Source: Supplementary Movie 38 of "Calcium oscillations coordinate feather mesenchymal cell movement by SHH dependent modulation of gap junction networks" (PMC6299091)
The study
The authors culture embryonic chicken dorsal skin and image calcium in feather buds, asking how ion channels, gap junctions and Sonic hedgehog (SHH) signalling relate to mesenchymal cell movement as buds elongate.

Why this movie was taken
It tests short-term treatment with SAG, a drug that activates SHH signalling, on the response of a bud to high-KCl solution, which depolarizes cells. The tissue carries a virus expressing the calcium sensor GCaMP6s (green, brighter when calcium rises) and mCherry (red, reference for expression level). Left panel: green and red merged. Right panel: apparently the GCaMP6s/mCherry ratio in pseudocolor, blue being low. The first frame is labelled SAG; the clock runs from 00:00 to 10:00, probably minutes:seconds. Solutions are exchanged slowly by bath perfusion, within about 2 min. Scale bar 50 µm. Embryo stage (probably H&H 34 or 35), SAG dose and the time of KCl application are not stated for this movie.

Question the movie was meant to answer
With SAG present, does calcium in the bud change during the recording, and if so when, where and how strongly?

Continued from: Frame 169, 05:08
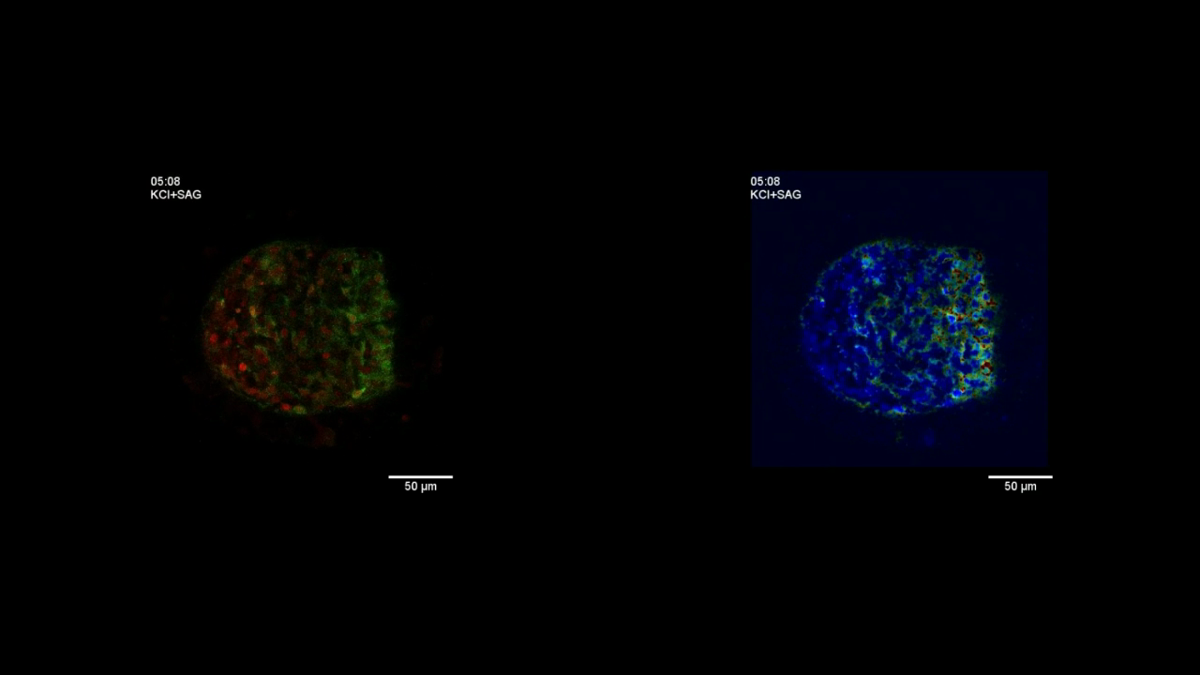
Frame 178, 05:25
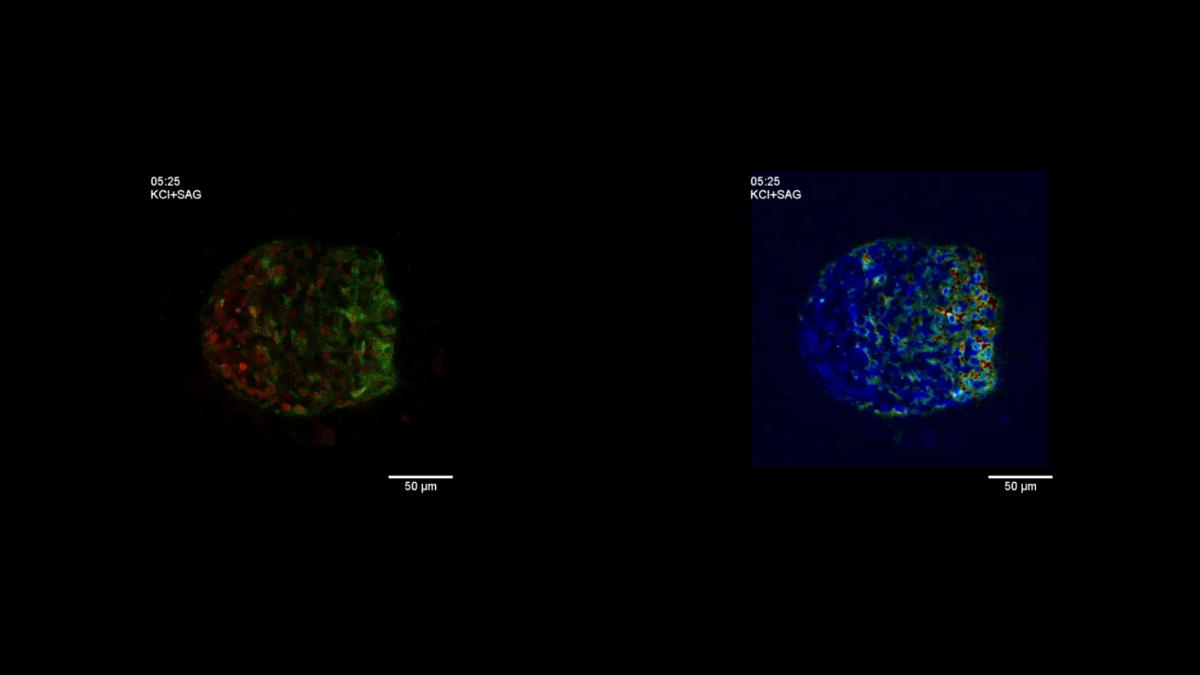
The bud's calcium response is now peaking on the straight side while the rounded edge has begun to recover, with KCl still labelled. Along the straight side, mesenchymal cells keep gaining calcium: between 05:08 and 05:25, high-ratio spots join into partial rims around nucleus-sized islands while GCaMP6s brightens. Some spots are already at the top of the ratio scale, so further rises there may be hidden. The middle nears its own peak more gently.

Near the upper margin, a roughly cell-sized patch just inward of the active cluster rises around 05:16 and stays raised, so the cluster may have gained a neighbour. Coupling could explain this, but so could a later independent response.

At the outer rounded side, GCaMP6s slips by about a sixth of its rise while mCherry holds. KCl has not been withdrawn, so removal is overtaking entry there on its own, perhaps because calcium channels inactivate or pumps catch up. That the weakest responders also turn first points to regional differences in calcium handling rather than in KCl delivery.

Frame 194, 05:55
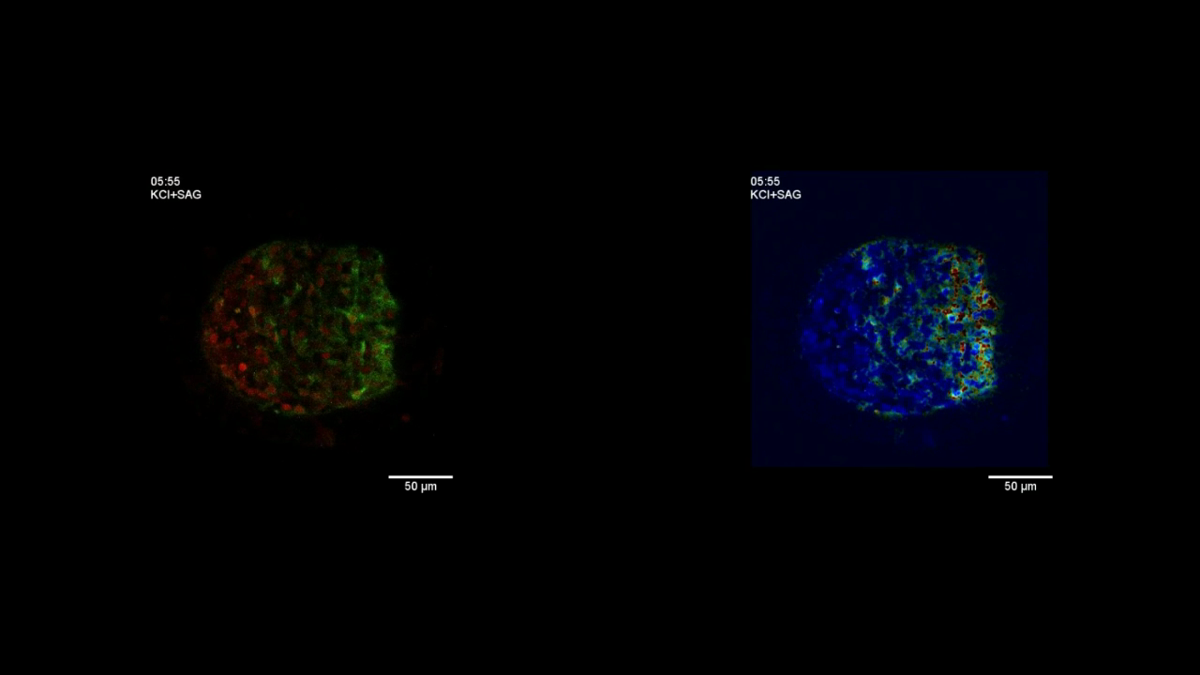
The straight side of the bud has reached a plateau, while the rounded side is clearing calcium. Mesenchymal cells on the straight side hold high ratios from 05:25 to 05:55, cresting near 05:35 without further spread. Calcium entry and removal may be nearly balanced there, perhaps because bath KCl has levelled off, some channels are inactivating, or pumps are working harder. Spots already at the top of the ratio scale could still hide small increases.

Recovery is deeper the nearer cells lie to the rounded edge. By 05:55 the outermost fifth has lost about half of its rise and the next part about a fifth, and fine strands at the inner limit of the visible response thin and dim. mCherry stays steady across these regions, so this is real clearance rather than a focus change, and it happens with the KCl label still on.

The patch inward of the upper-margin cluster stays raised, and one or two small patches further inward strengthen gradually. Local coupling could link them, though similarly excitable neighbours would look the same.

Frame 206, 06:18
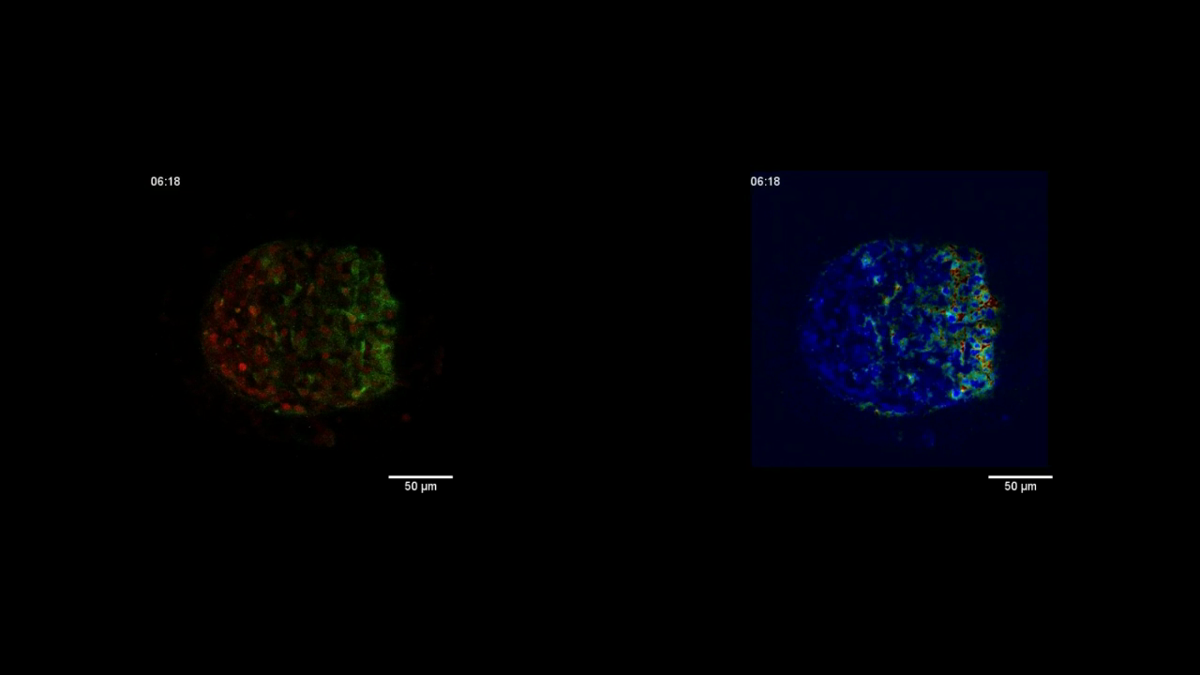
The whole bud is now recovering, with calcium removal overtaking entry everywhere and furthest along in the weaker responders. By 06:18 cells at the rounded edge keep only about a third of their calcium rise, those in the middle about three-quarters and those on the straight side about five-sixths. The mesenchymal network through the middle thins into separate strands and GCaMP6s dims there. The patch inward of the upper-margin cluster keeps a high-ratio core until about 06:12, then drops by 06:18, while the paired patches deeper inside stay raised. So recovery is graded across the bud, with individual cells adding their own timing, rather than a sharp recovery wave.

Straight-side cells still hold high ratios, losing calcium first low on the edge, where they had led the rise. The strongest responders may have more calcium to clear or more sustained entry.

The KCl+SAG label disappears at about 06:04, probably marking washout of both. But exchange is slow and the decline had already begun, so channel inactivation or stronger pumping probably started it, with repolarization likely to add later.

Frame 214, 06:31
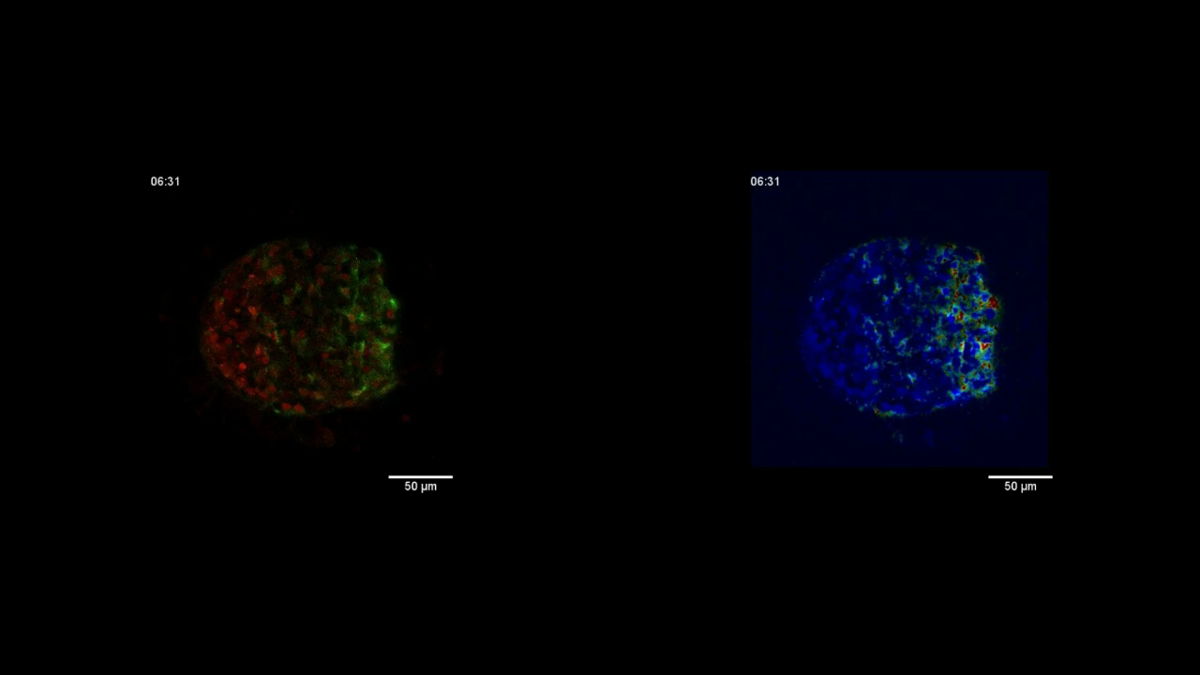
Recovery is now clear in the strong responders: mesenchymal cells on the straight side are clearing calcium faster than it enters. From 06:18 to 06:31 their high-ratio spots become fewer, mainly in the inner part of this region, and the network reaching toward the middle breaks up further, leaving the centre with about 60% of its rise. The upper-margin cluster fades, the paired patches deeper inside dim gradually, and the small patch just inward of the cluster persists at a low level.

One cell at the very edge of the straight side does the opposite and brightens sharply in GCaMP6s. Its mCherry brightens with it, so it is probably moving into the imaged plane rather than taking up more calcium; its ratio still shows high calcium. Other mCherry-marked cells are changing too, so the plane through the bud is shifting and single-cell losses or gains at this time are unreliable. Averaged over whole regions mCherry barely changes while GCaMP6s falls, which favours real clearance. KCl is probably still washing out, so repolarization may be incomplete.

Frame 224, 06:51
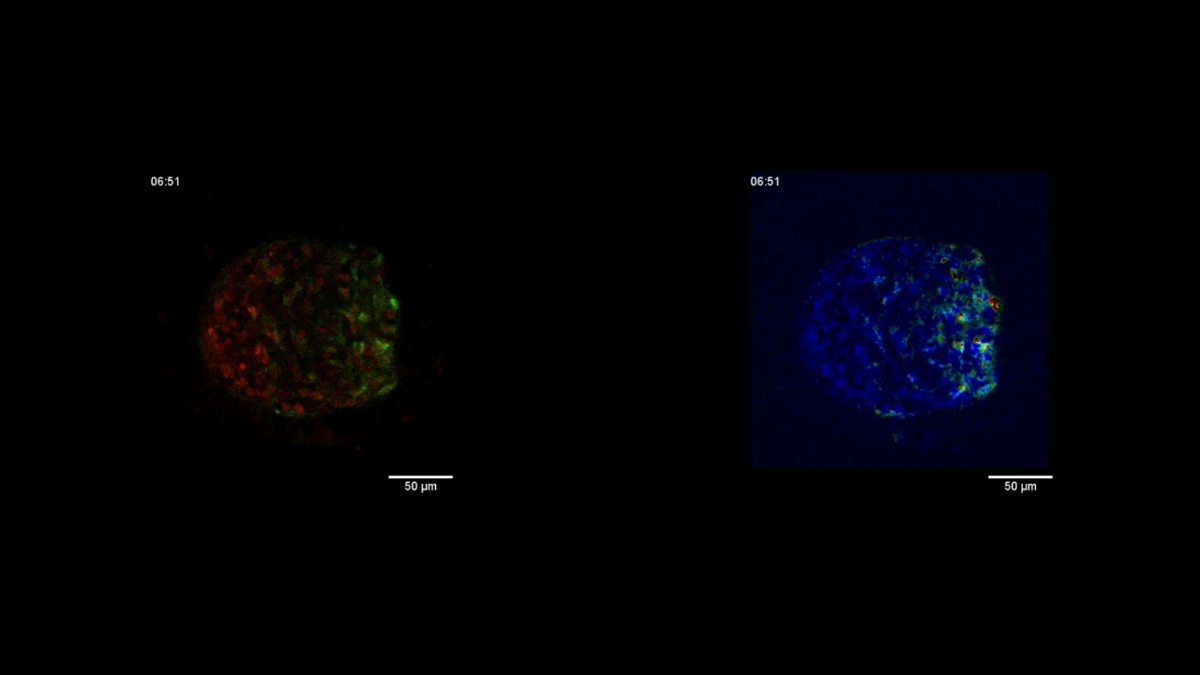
The straight-side cells keep clearing calcium, but slowly, so entry has probably fallen without stopping. From 06:31 to 06:51 high-ratio spots become fewer along this side, and much of the network between them slips to lower ratios; about two-thirds of the straight-side rise remains, against about half in the middle and a fifth at the rounded edge. Strands through the middle thin further, and the remnant near the upper-margin cluster fades towards rest. The order of recovery still runs from the rounded side to the straight side, so the cells that gained least are finishing first.

In neurons, GCaMP6s signals decay within seconds, so sensor kinetics alone are unlikely to explain a fall this slow. Incomplete KCl washout, which would keep some cells partly depolarized, is a better explanation; slow pumping or continued store release could contribute.

The cell at the very edge stays bright, but its mCherry continues to climb faster than its GCaMP6s, so its ratio is in fact coming down. Rounded-side cells stay near rest, so washout has not triggered a delayed response there.

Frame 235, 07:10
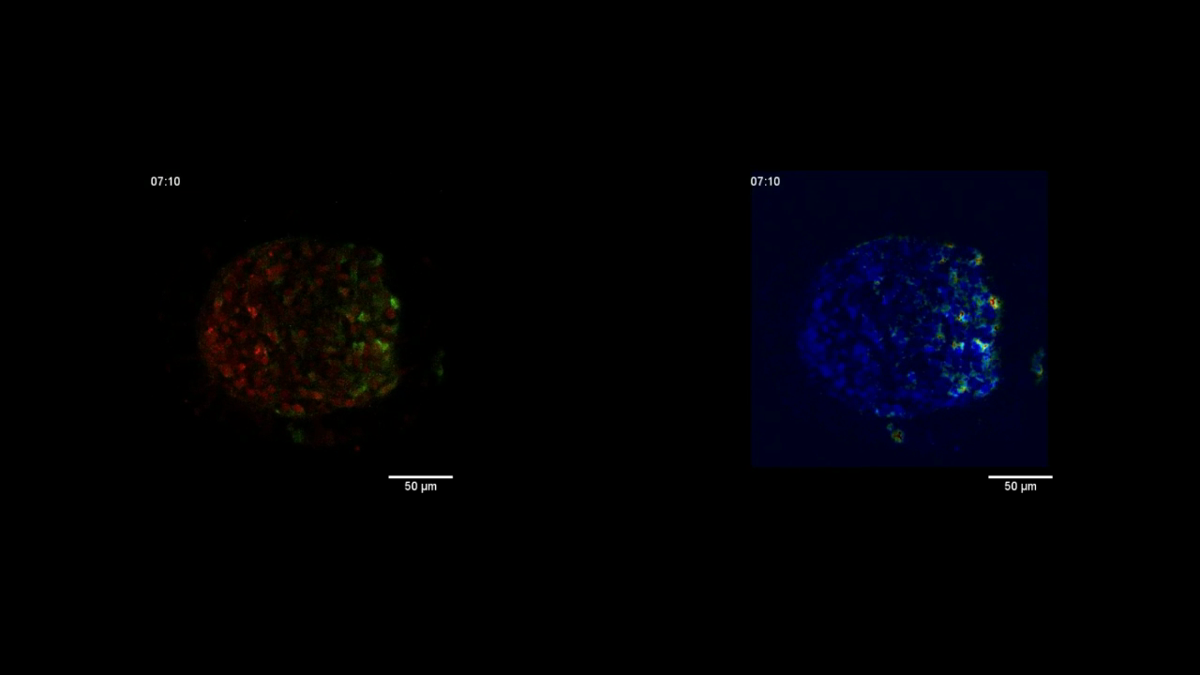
The bud's straight-side cells are halfway through clearing their calcium after KCl. From 06:51 to 07:10 their high-ratio spots become fewer and the network between them dims, while strands through the middle and along the lower margin shrink towards rest. The cell at the very edge loses some of its peak ratio, as mCherry still rises while its GCaMP6s holds, and one neighbour lower on that side stays bright, so recovery remains uneven.

Two sites in the ring around the core, probably epithelium, behave differently. About 35 µm beyond the straight edge, one patch jumps more than twentyfold in GCaMP6s between 06:56 and 06:59; a neighbouring spot some 13 µm away joins at about 07:04–07:06, making the pair about 25 µm long, and both are fading by 07:10. Steady mCherry beforehand makes this a real transient, and the delay fits spread to a neighbour or along the cell. It resembles the paired event seen under SAG at 00:38. Within a few seconds of it, the ring cell below the lower margin also brightens abruptly and stays raised; part of that could be a change of plane. The mesenchymal core does not respond to either event.

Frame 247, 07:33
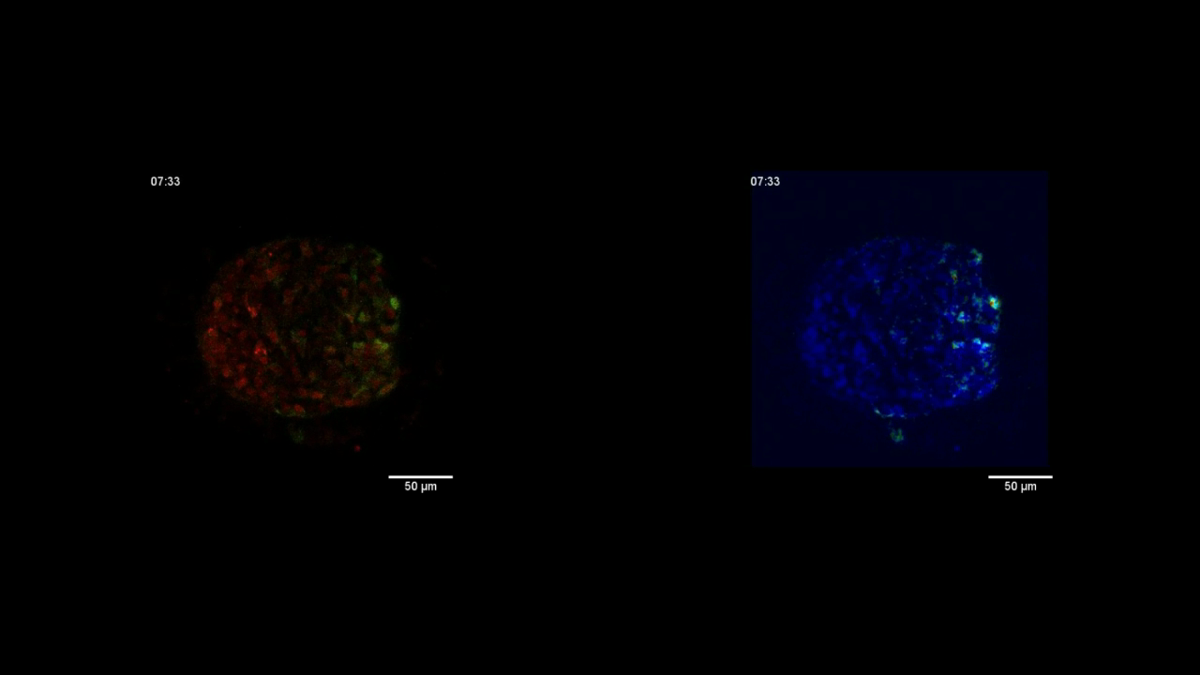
The straight-side cells are returning towards calcium rest, and their collective response is breaking into isolated cells. Between 07:10 and 07:33 the network along this side, especially its lower part, drops to low ratios, leaving a little over a third of its rise. GCaMP6s dims while regional mCherry remains, so real clearance is likelier than focus loss. About 90 seconds after the label disappeared, KCl washout is probably well advanced. Repolarization would close voltage-gated channels and let pumps remove calcium with less opposing entry.

Three or four cell-sized patches persist: one at the very edge, its ratio still high but falling, and others just inward. With quiet cells between them, they look like slow-clearing individuals rather than a coupled group. A thin strand along the lower margin stays modestly raised, so recovery is not uniform.

In the surrounding ring, the pair of spots beyond the straight edge is gone by about 07:17, within roughly 20 seconds of appearing, confirming a brief transient. The ring cell below the lower margin declines only partway.

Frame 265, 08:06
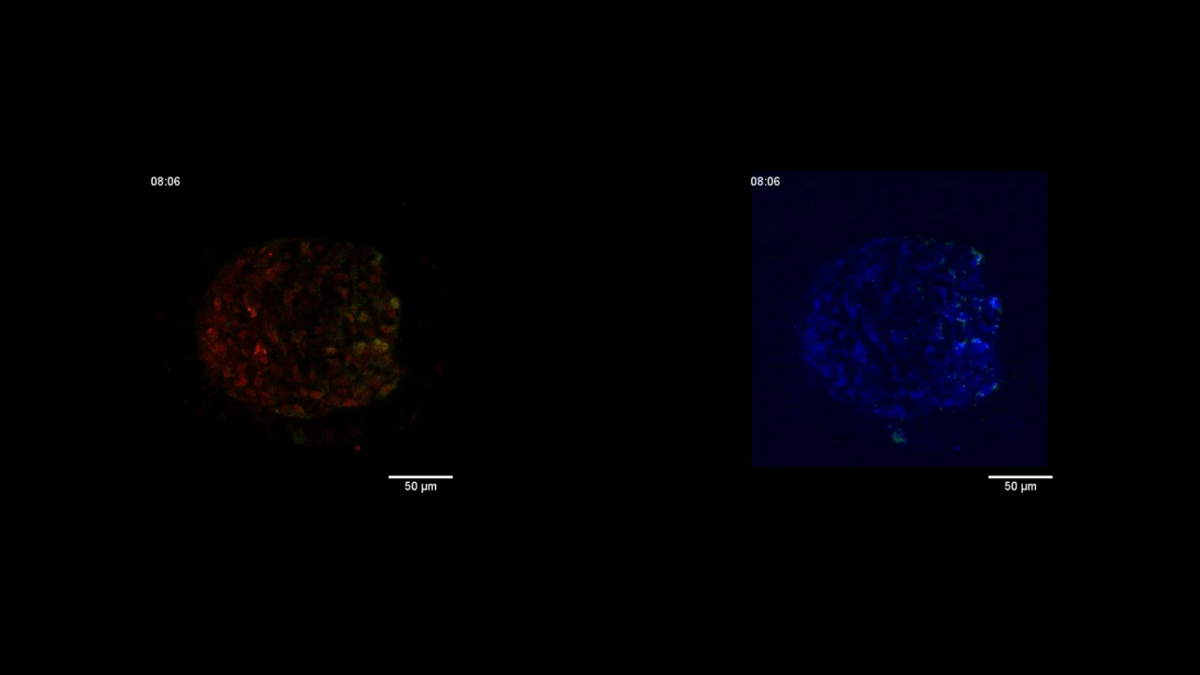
The bud is close to calcium rest, because even its most persistent responders are clearing calcium: about a quarter of the rise remains on the straight side, an eighth in the middle and almost none on the rounded side. The cell at the very edge of the straight side, still well raised at 07:33, falls by 07:44 and is low by 08:06. Its GCaMP6s drops by nearly half while mCherry stays bright, so this is real removal. Two neighbouring patches further inward hold until about 07:55, then drop. This late, cell-by-cell recovery two minutes after the label disappeared fits repolarization finally closing the remaining entry routes, and its reversibility argues against injury as the cause of the bud's response.

Isolated activity may continue. A small spot near the middle strengthens slightly around 07:49–07:55 and is gone by 08:06, without recruiting neighbours. In the ring below the lower margin, the same cell brightens a second time, peaking near 07:47–07:55 before falling, which suggests repeated calcium events in one epithelial cell, although its mCherry rises a little too.

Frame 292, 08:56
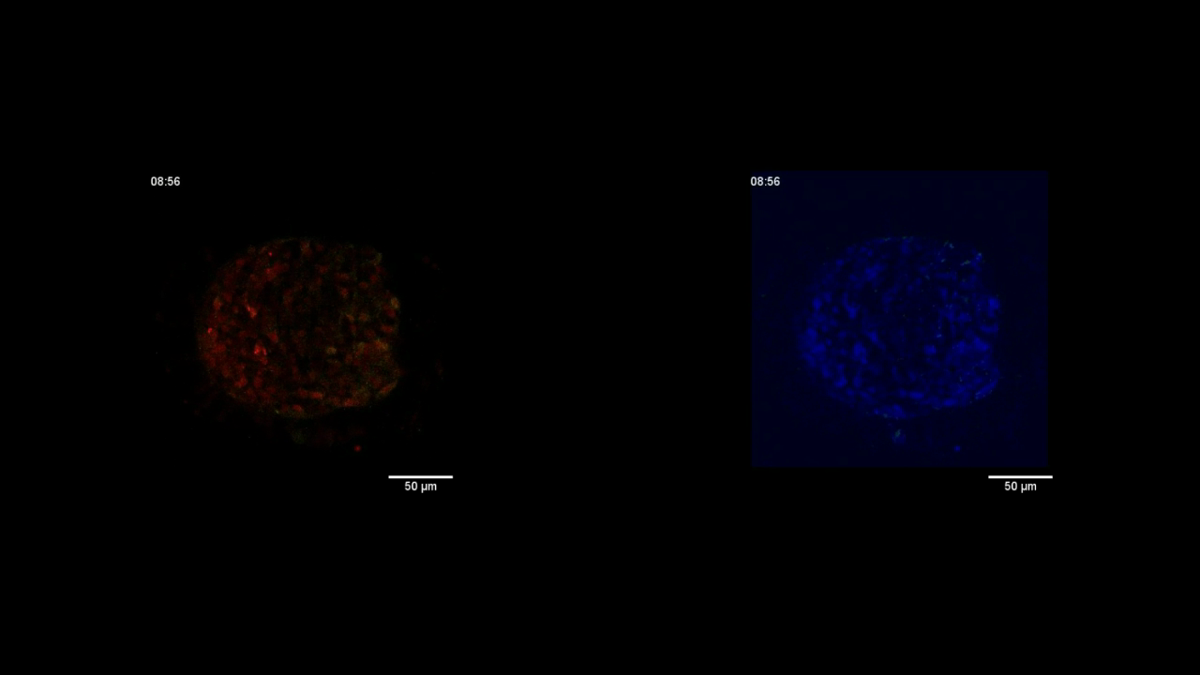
The bud has nearly returned to calcium rest: by 08:56, almost three minutes after the KCl label disappeared, straight-side mesenchymal cells keep only about a tenth of their calcium rise and the rounded side none. In the ratio image they look almost alike, apart from a few sub-cellular points. Straight-side GCaMP6s fades while mCherry stays visible, so pumps have probably removed the load once repolarization closed the entry routes. The cells thus survived the response with calcium control intact, at least over this time.

The last decline was not smooth. One straight-side cell, a little inward of the edge, rebounds to about mid-scale by 08:14, stays raised until 08:31 and is low by 08:39, while its neighbours keep falling and its mCherry stays steady. Its duration resembles the isolated transients before KCl, so spontaneous store release or brief entry is plausible, though residual depolarization could contribute. A short strand at the lower margin also rises near 08:48 and fades by 08:56, without spreading. The ring cell beyond that margin declines gradually.

